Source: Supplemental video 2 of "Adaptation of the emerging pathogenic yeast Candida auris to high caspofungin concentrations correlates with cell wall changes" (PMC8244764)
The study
The authors study how the pathogenic yeast Candida auris responds in vitro to echinocandins, antifungal drugs that block synthesis of the cell wall polymer β-1,3-glucan. They compare it with Candida albicans, using growth tests, cell wall staining, live imaging and gene expression.

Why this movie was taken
To watch C. auris (strain CL-10836, according to the text) in real time at different concentrations of the echinocandin caspofungin. Three panels are shown side by side: left, "CC" (taken to be control cells without drug); middle, "CAS 0.5 mg/L" (intermediate caspofungin); right, "CAS 8 mg/L" (high caspofungin). Cells are in RPMI medium with glucose in microtitre wells at 35 °C. The images are greyscale transmitted light from a confocal microscope (10x objective, 2x zoom), with no fluorescent marker. One picture was taken every 5 min; the printed clock runs from 00:00 to 16:10 h. Scale bars 25 µm.

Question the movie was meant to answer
How do growth and cell morphology of C. auris over time compare without caspofungin and at the two concentrations?

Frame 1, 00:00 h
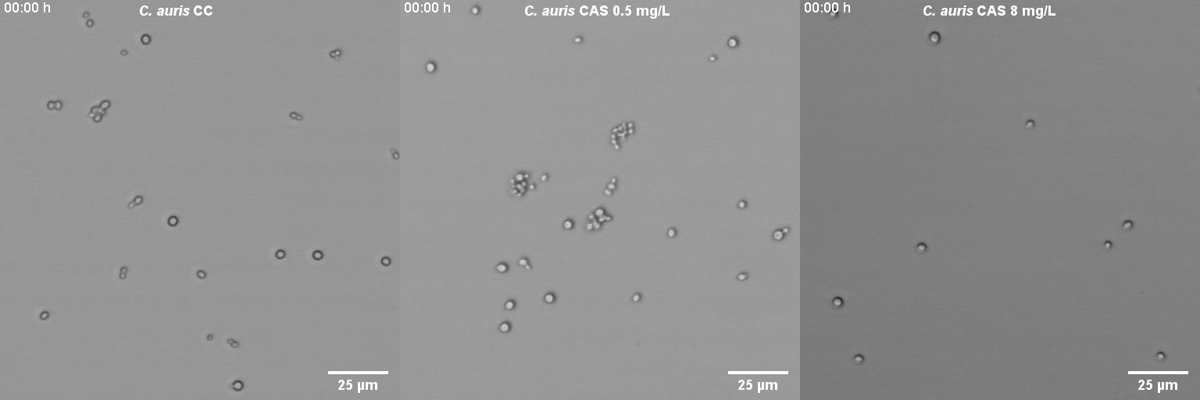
*Candida auris* grows as an oval budding yeast: each mother pushes out a bud, the nucleus divides, and a chitin-rich septum closes the neck before the daughter separates. Turgor drives this expansion, and a wall of β-1,3-glucan, chitin and mannoproteins contains it. Caspofungin blocks the Fks glucan synthase, which spins new glucan mainly where the wall is growing, so buds and septa should be its most exposed sites. In other yeasts, blocked cells may swell, fail to separate or lyse, or may compensate with extra chitin; some strains even grow better at very high doses than at intermediate ones. Three doses test which of these happens here.

At the start, no drug effect can be read yet. Control cells are round to oval, a few micrometres across, and several are doublets, some with a smaller partner, consistent with cells caught mid-budding or not yet separated. The 0.5 mg/L population includes single cells and compact clusters, probably daughters that stayed attached or aggregates carried over from the inoculum. The 8 mg/L field holds only about eight, mostly single, intact-looking cells. Because starting numbers and clustering differ, each population's growth has to be judged against its own beginning.

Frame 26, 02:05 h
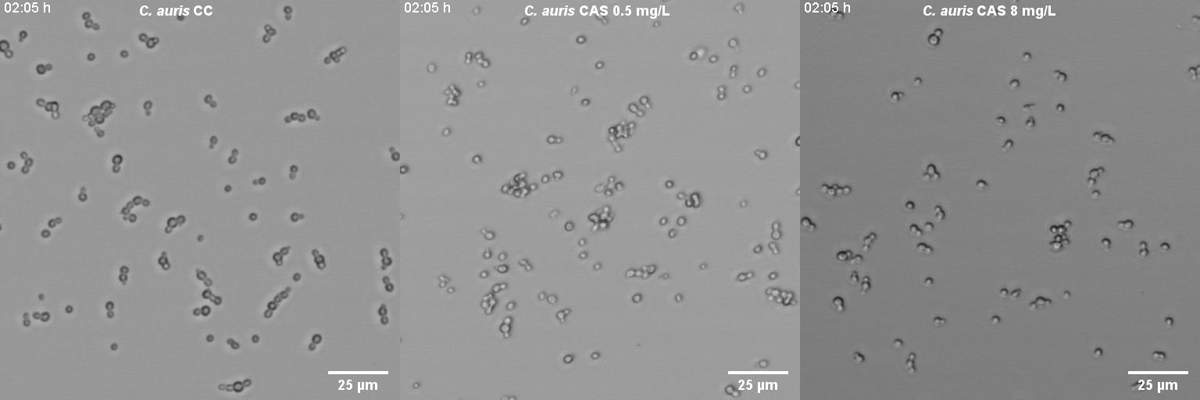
Control cells have left lag and are budding repeatedly. One round mother shows a small bud by 00:35, which enlarges over the next half hour; a second bud emerges by about 01:40, roughly an hour after the first. Polarized secretion and new wall synthesis presumably drive each bud. Daughters often stay attached and bud themselves, so single cells become short chains, probably because septum digestion lags behind the next cycle.

Much of the rise in cell number, however, is settling: whole cells appear in empty areas in all three wells, and the 8 mg/L field goes from about eight cells to several dozen, too fast for division. So 00:00 is not a fair baseline, and individual cells must be followed.

Cells at 0.5 mg/L are already collapsing. At least five singles, the first at 00:25, lose much of their contrast within one 5 min step, in place and beside sharp neighbours, leaving pale outlines; one at 00:30 keeps a faint tail at one pole. Contents escaping through a failed wall would look like this, so it is probably lysis. No control or 8 mg/L cell does this yet. At 8 mg/L a round, dark-rimmed cell even starts a bud at about 01:20.

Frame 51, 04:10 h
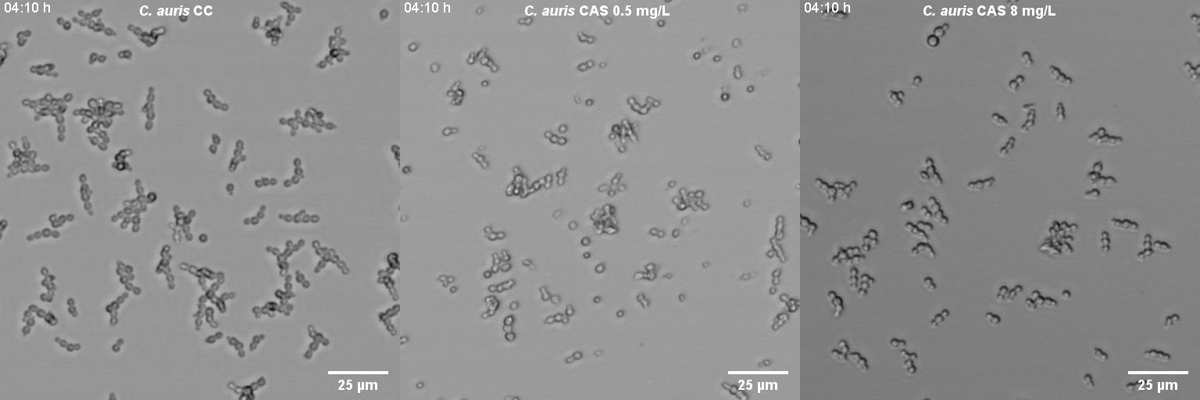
Control cells are now in sustained growth, with daughters budding before they separate. One mother with a small bud at 02:05 becomes a chain of about four cells by 03:10 and adds more by 04:10. Elsewhere mothers and daughters bud at different sites, so chains branch into small colonies, some piling up out of focus. Not every cell joins in: a few singles and doublets barely advance, suggesting unequal lag.

Cells at 0.5 mg/L divide into survivors and casualties. At least nine more cells collapse to pale outlines in single 5 min steps, one at 03:20 with a smear beside it, so probable lysis is frequent here. In one doublet a cell collapses by 04:00 while its partner stays sharp. Other singles bud into chains of two to four.

At 8 mg/L, singles become doublets or triplets at a similar pace, and no clear collapse is seen. The dark-rimmed mother completes a daughter, which itself buds by about 03:35. Landing now contributes little. Cell-covered area doubles in about 1.8 h in the control, 2.5 h at 8 mg/L and 5 to 7 h at 0.5 mg/L. The higher dose is therefore the milder one here, as a paradoxical response would be, mainly because more cells survive it. Residual glucan or chitin reinforcement could explain that.

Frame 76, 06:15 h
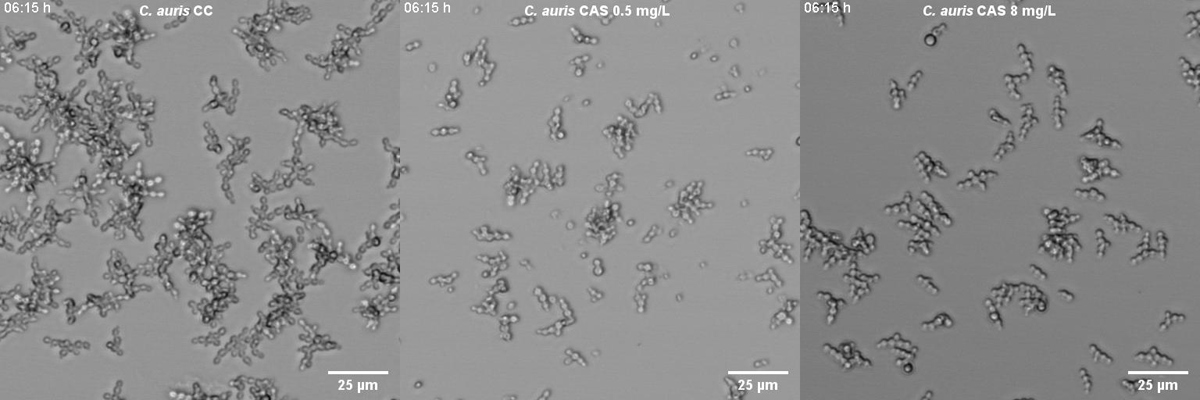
Control cells are multiplying much faster than either drugged population. Attached daughters bud from several sites, so small chains become branched colonies that meet their neighbours and rise above the focal plane. Such lasting attachment fits delayed septum separation, although cell-to-cell adhesion could also help. The piled cells can no longer be counted reliably, and a few small chains still lag behind.

Both drugged populations keep budding, but slowly: many followed singles have become chains of about three to six cells since 02:05 at either dose. The 0.5 mg/L well as a whole still lags, with cell-covered area doubling in 5 to 6 h against about 2.7 h at 8 mg/L, because it carries many collapsed or non-budding singles. At least one more collapses there, at 04:20. The partner left by an earlier collapse now buds, so one cell's death need not stop its attached sister.

At 8 mg/L, the dark-rimmed cell's daughter abruptly loses its smooth bright body at 04:20 and stays a crumpled remnant, probably lysed. The mother, about 4.3 µm across, makes no further bud. The largest clump, at the field edge, partly reflects neighbouring groups shifting together. Caspofungin thus kills occasional cells even here, while residual glucan synthesis probably lets most continue.

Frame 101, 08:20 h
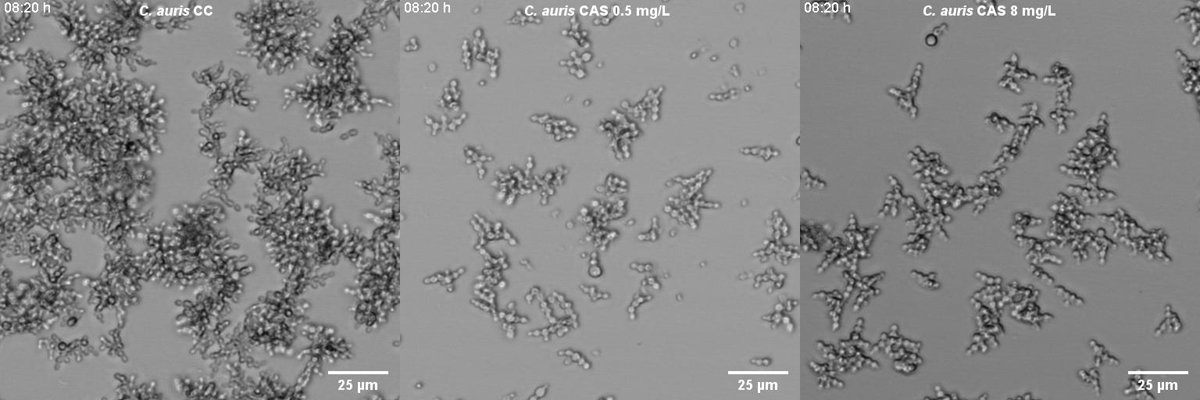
Control cells are still multiplying fast. Neighbouring branched colonies fuse into thick, multilayered masses with new buds radiating from their margins. Because daughters stay attached while budding continues, the colonies pile upward, so overlap and blur now hide most of their true growth.

Cells at 8 mg/L now build larger colonies than those at 0.5 mg/L, covering about 1.2 times the area although fewer had settled. At 8 mg/L, most chains add cells and branch, although several groups also shift and touch, so the big clusters are not all new cells. At 0.5 mg/L, surviving clusters extend and the well's expansion speeds up, while the small singles that hardly change include both pale, collapsed outlines and sharp, intact cells, probably dead and arrested respectively. A paradoxical response would fit, possibly through chitin compensation, but differences between wells remain possible.

One cell at 0.5 mg/L swells. The round cell beneath the central cluster, about 5.4 µm wide with its dark border at 04:10, reaches about 7.9 µm while carrying a short chain of daughters, consistent with turgor stretching a weakened wall. At 8 mg/L, the dark-rimmed mother keeps its size and its collapsed daughter. Neither bursts in this interval.

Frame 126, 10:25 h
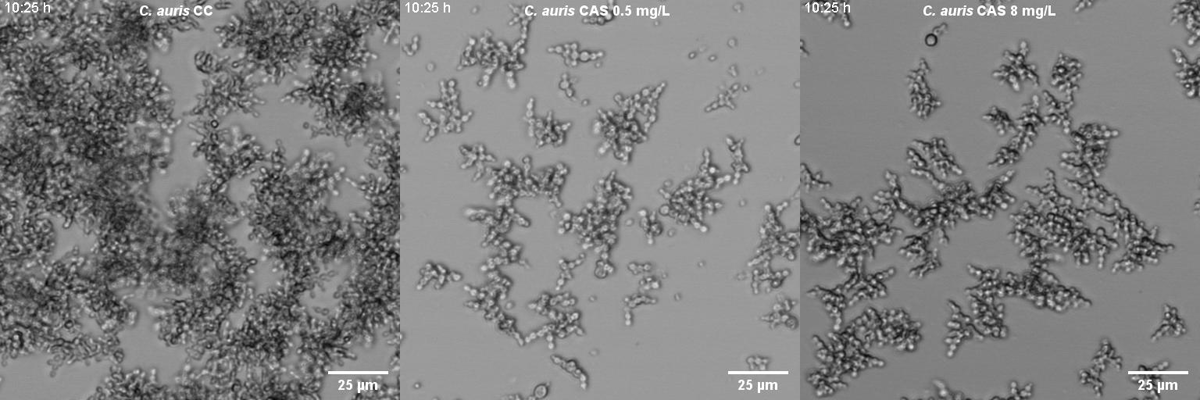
Control cells keep multiplying fast, and their colonies have joined into an almost continuous, multilayered mass. Budding at the margins and shifting of whole colonies close most of the gaps. Overlap hides the interior, so further growth or nutrient limitation can no longer be read there.

At 0.5 mg/L, stretched cells now fail. The large round cell under the central cluster abruptly loses contrast between 08:25 and 08:30, with faint specks in the medium beside it, and remains as a thin-rimmed outline while its neighbours bud. A second cell, swelling at the lower edge of the field, loses its smooth bright interior between 10:15 and 10:20 and shrinks to a granular body. Both fit turgor overcoming a glucan-poor wall, probably ending in lysis.

Both drugged populations still bud. At 0.5 mg/L, surviving clusters thicken and branch, now spreading at least as fast as those at 8 mg/L, while many tiny singles stay unchanged. At 8 mg/L, colonies remain larger, but movement inflates the difference: a three-armed colony reorients within 20 minutes, and others slide together into long aggregates. The 0.5 mg/L well does this too, with one chain relocating against a neighbouring cluster late on. The 8 mg/L dark-rimmed cell is unchanged, consistent with arrest.

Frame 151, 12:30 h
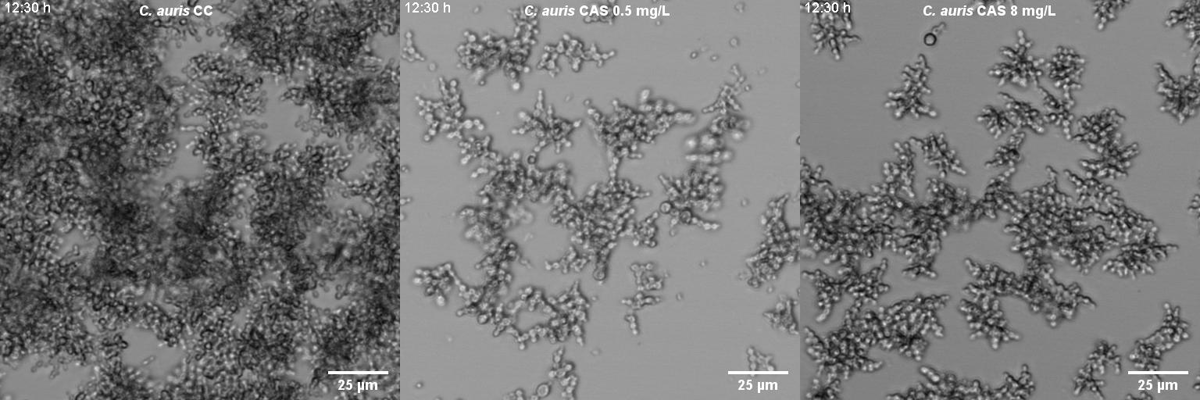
Control cells appear still to be budding at colony margins, narrowing the gaps, while the mass thickens and darkens. A few clearings persist, and much new growth probably goes upward, so slower spread cannot be taken as starvation.

Both drugged populations continue slow, attached budding. At 0.5 mg/L, colonies add arms and link across former gaps, although some lower groups also slide together into an arc. Cells on the left and right flanks look enlarged, but they blur as colonies rise out of focus, so this is not evidence of swelling. A sharply outlined round cell beside the right-hand colony is a better case of a stretched wall: its rim widens from about 4.6 µm at 10:35 to 5.2 µm at 11:35, and it stays intact. The collapsed lower-edge cell remains a granular body, and many tiny singles are unchanged.

At 8 mg/L, colonies fill out and still shift, with cells of fairly even size, and the dark-rimmed cell persists beside its collapsed daughter. Cell-covered area now doubles in about 6 h at both doses, so the larger spread at 8 mg/L is kept but no longer growing. Residual glucan synthesis or chitin reinforcement probably sustains the survivors at both doses, without mass lysis.

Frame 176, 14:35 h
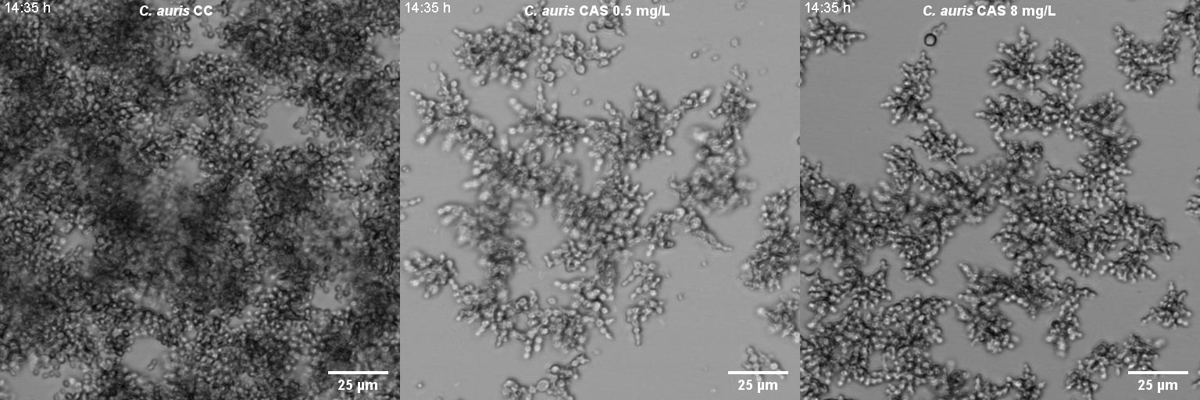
Drugged cells are still budding slowly and staying attached, and their colonies now behave as cohesive bodies. At 8 mg/L, a central aggregate joins its neighbours, blurs out of focus by 13:55, then looks sharper and rearranged at 14:35. The upper-right colony keeps its place until 14:15, then appears rotated or displaced 20 minutes later. Such jumps are movement, probably tipping or drift as branches outgrow their footing, and they suggest that the cell-cell links hold despite reduced glucan. Steadier colonies gain only a few marginal cells.

At 0.5 mg/L, colonies thicken and bridge gaps, and one arm on the right lengthens into a tapering chain. Cells at 8 mg/L still cover slightly more area, about 1.15 times, but those at 0.5 mg/L are catching up, so the doses no longer differ in visible growth rate as they did in the first hours. The sharply outlined round cell beside the right-hand colony can still be followed, bright and intact, to 14:35, so a stretched wall can hold for hours. Many tiny singles there, and the dark-rimmed cell at 8 mg/L, remain undivided.

Control cells continue filling most remaining clearings, while layering hides their division rate. No population shows mass lysis.

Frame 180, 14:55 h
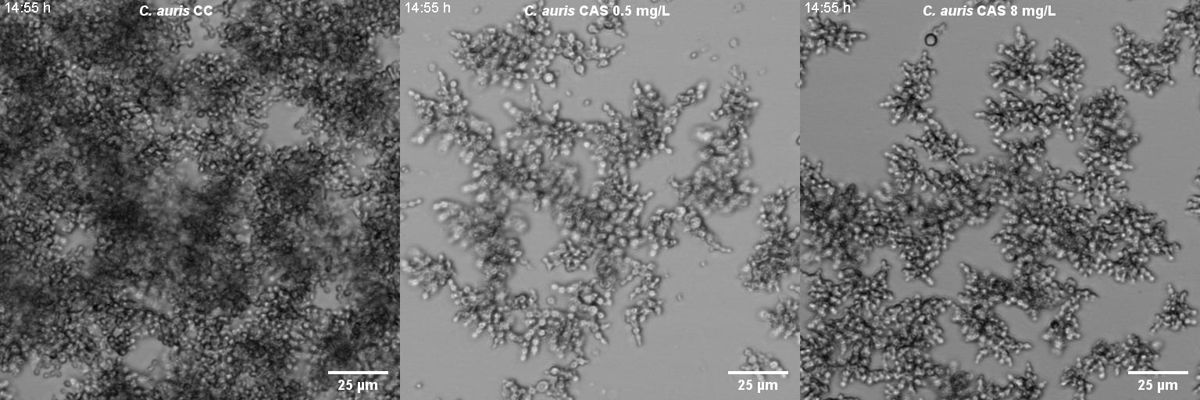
The drugged colonies mainly rearrange here: 20 minutes is shorter than the roughly hourly budding seen early in the control, so little new growth is expected. At 8 mg/L, the right-hand colony pulls away from the row beside it, and a lower colony changes shape within five minutes, with part of it now hanging below. These shifts are too abrupt for budding. The colonies move as units, so their internal attachments hold, but contacts between colonies can be loose, and touching groups are not necessarily one family.

At 0.5 mg/L, the upper colony also shifts. A large round cell at its lower edge, already present as a textured ring at 14:35, turns bright and sharply outlined at 14:45 and stays so through 14:55. The switch comes with the shift and without a clear change in size, so tipping or refocusing probably explains it rather than sudden swelling, though its wall may already be stretched. Scattered tiny cells there, and the dark-rimmed cell at 8 mg/L, remain undivided.

Control cells barely alter their clearings' outlines, and layering hides any division inside the mass. No population shows visible mass lysis.

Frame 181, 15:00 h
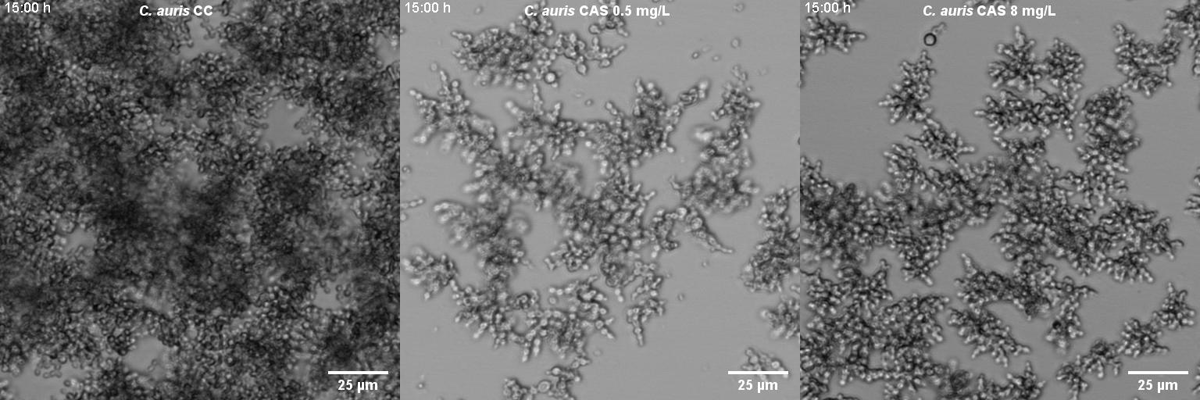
At 8 mg/L, whole colonies are still rearranging, and five minutes is too short for budding to explain it. The lower colony, whose part was hanging below at 14:55, now lies as two groups with a gap between them. Near the lower right edge, a branched group seems to have left one neighbour and come up against another, while the colony above them blurs, probably by tipping. Each piece keeps its branches, so the links within it hold while the contacts between pieces give way. This supports the earlier view that touching groups need not be one family, although a broken mother-daughter junction cannot be excluded. Gravity, fluid drift or the push of growing branches could supply the force.

Cells at 0.5 mg/L barely change, and the sharply outlined round cell stays intact, as does the undivided dark-rimmed cell at 8 mg/L. Control cells hold the outlines of their clearings, so no growth or lysis can be read there over this interval.

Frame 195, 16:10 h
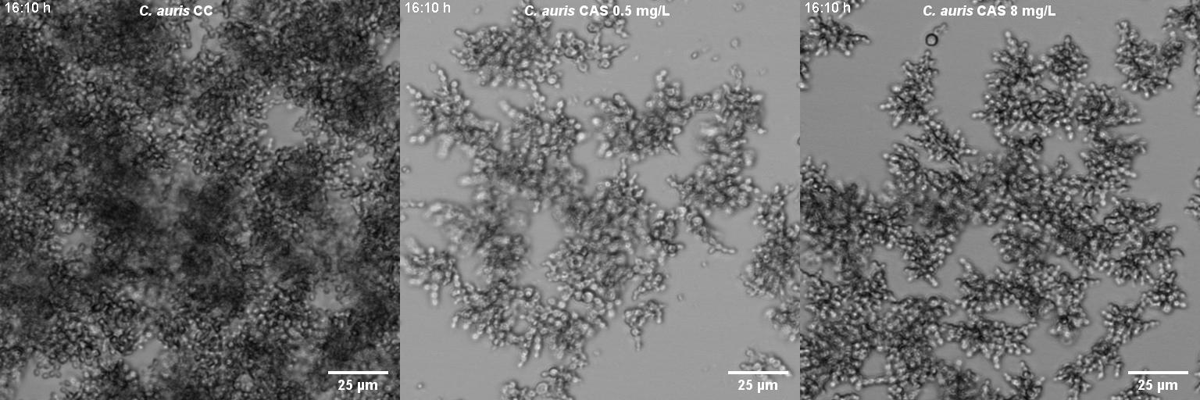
Drugged cells end the movie still attached in branched colonies, growing far less than the control but not stopped. Over these 70 minutes a few margins thicken, as slow budding would do, but rearrangement dominates. At 8 mg/L, a star-shaped colony near the right edge jumps toward the group above it between 15:35 and 15:45, keeping its branches. At 0.5 mg/L, the colony with the long upper arm becomes compact and upright, and lower groups close on the central cluster. Its shortened arm therefore probably reflects tipping, not shrinkage.

The sharply outlined round cell at 0.5 mg/L abruptly loses its dark rim between 15:10 and 15:15, then stays visible as a duller body to the end. Its colony shifts at the same time, so it may have leaked its contents, as earlier swollen cells there did, or only moved out of focus. At 8 mg/L the dark-rimmed cell, still about 4.3 µm across, has not budded again and keeps its collapsed daughter.

Control cells have nearly filled their field, and some clearings narrow further. Overall, both doses slow growth strongly. The low dose also cost it many single cells in the first four hours, yet neither dose cleared its well, probably because residual glucan or compensating chitin supports the survivors' walls.

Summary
*Candida auris* multiplies by budding, which requires new β-1,3-glucan at the bud and septum. Whole cells were still settling until about 02:05, so 00:00 is not a fair baseline. Control cells then budded, early on at roughly hourly intervals in one followed mother. Daughters stayed attached and budded themselves, giving branched colonies by 06:15, a nearly continuous multilayer by 10:25 and an almost full field by 16:10.

Cells at both caspofungin doses grew far less but did not stop. At 0.5 mg/L, at least fifteen single or paired cells collapsed to pale outlines between 00:25 and 04:20, each within 5 min, and two swollen cells failed at 08:30 and 10:20. This is probably lysis. At 8 mg/L only one clear collapse was seen, a daughter at 04:20, and none in the control while cells could be told apart. Survivors built branched colonies that also slid and tipped as units, so spread overstates growth. Residual glucan synthesis or extra wall polymers, neither measured here, probably kept them intact; in other *C. auris* work caspofungin roughly halved rigid β-1,3-glucan while chitin rose (PMC12238410).

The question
The movie answers largely. From 02:05 to 06:15, cell-covered area doubled in about 1.8 h in control, 2.6 h at 8 mg/L and 5 to 7 h at 0.5 mg/L. The higher dose was thus milder early on, mainly through fewer deaths and fewer non-budding cells, since followed survivors budded at similar rates. Later the two doses grew at similar rates, with 8 mg/L still covering about 1.2 times the area of 0.5 mg/L at 16:10. This resembles a paradoxical response, but one well per dose, unequal seeding and colony movement leave it unproven; in one survey no clinical *C. auris* isolate showed paradoxical growth, although trailing growth was common (PMC7560028).

In morphology, cells in all three wells remain budding yeasts in attached clusters, without evident hyphae. A few cells at 0.5 mg/L swell before failing, one from about 5.4 to 7.9 µm. Viability was not measured.

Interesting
1. Control cells stay attached without drug, so clustering is not simply caspofungin damage. It could reflect slow septum digestion or adhesion between cells. Attachment is certain; its cause is not. Septal chitin staining, chitinase treatment and mixing differently labelled cells would separate these.

2. Death at 0.5 mg/L is sudden, early and mostly of isolated cells, twice with a faint smear beside the cell. The collapse is sure; lysis, and a breach at a bud site, are inferred. Propidium iodide during imaging would test this. The study's *C. albicans* movie also shows more growth at 8 than at 0.5 mg/L, so replicate wells over more doses, with chitin staining, could test a shared high-dose protection.

3. One dark-rimmed round cell at 8 mg/L buds at 01:20, loses that daughter at 04:20, and then stays unbudded and about 4.3 µm wide to 16:10. It is not swelling, so it could be arrested after a failed bud or dead with its contents retained. Only one cell shows this, so confidence is low. Drug washout with viability and chitin stains would tell.

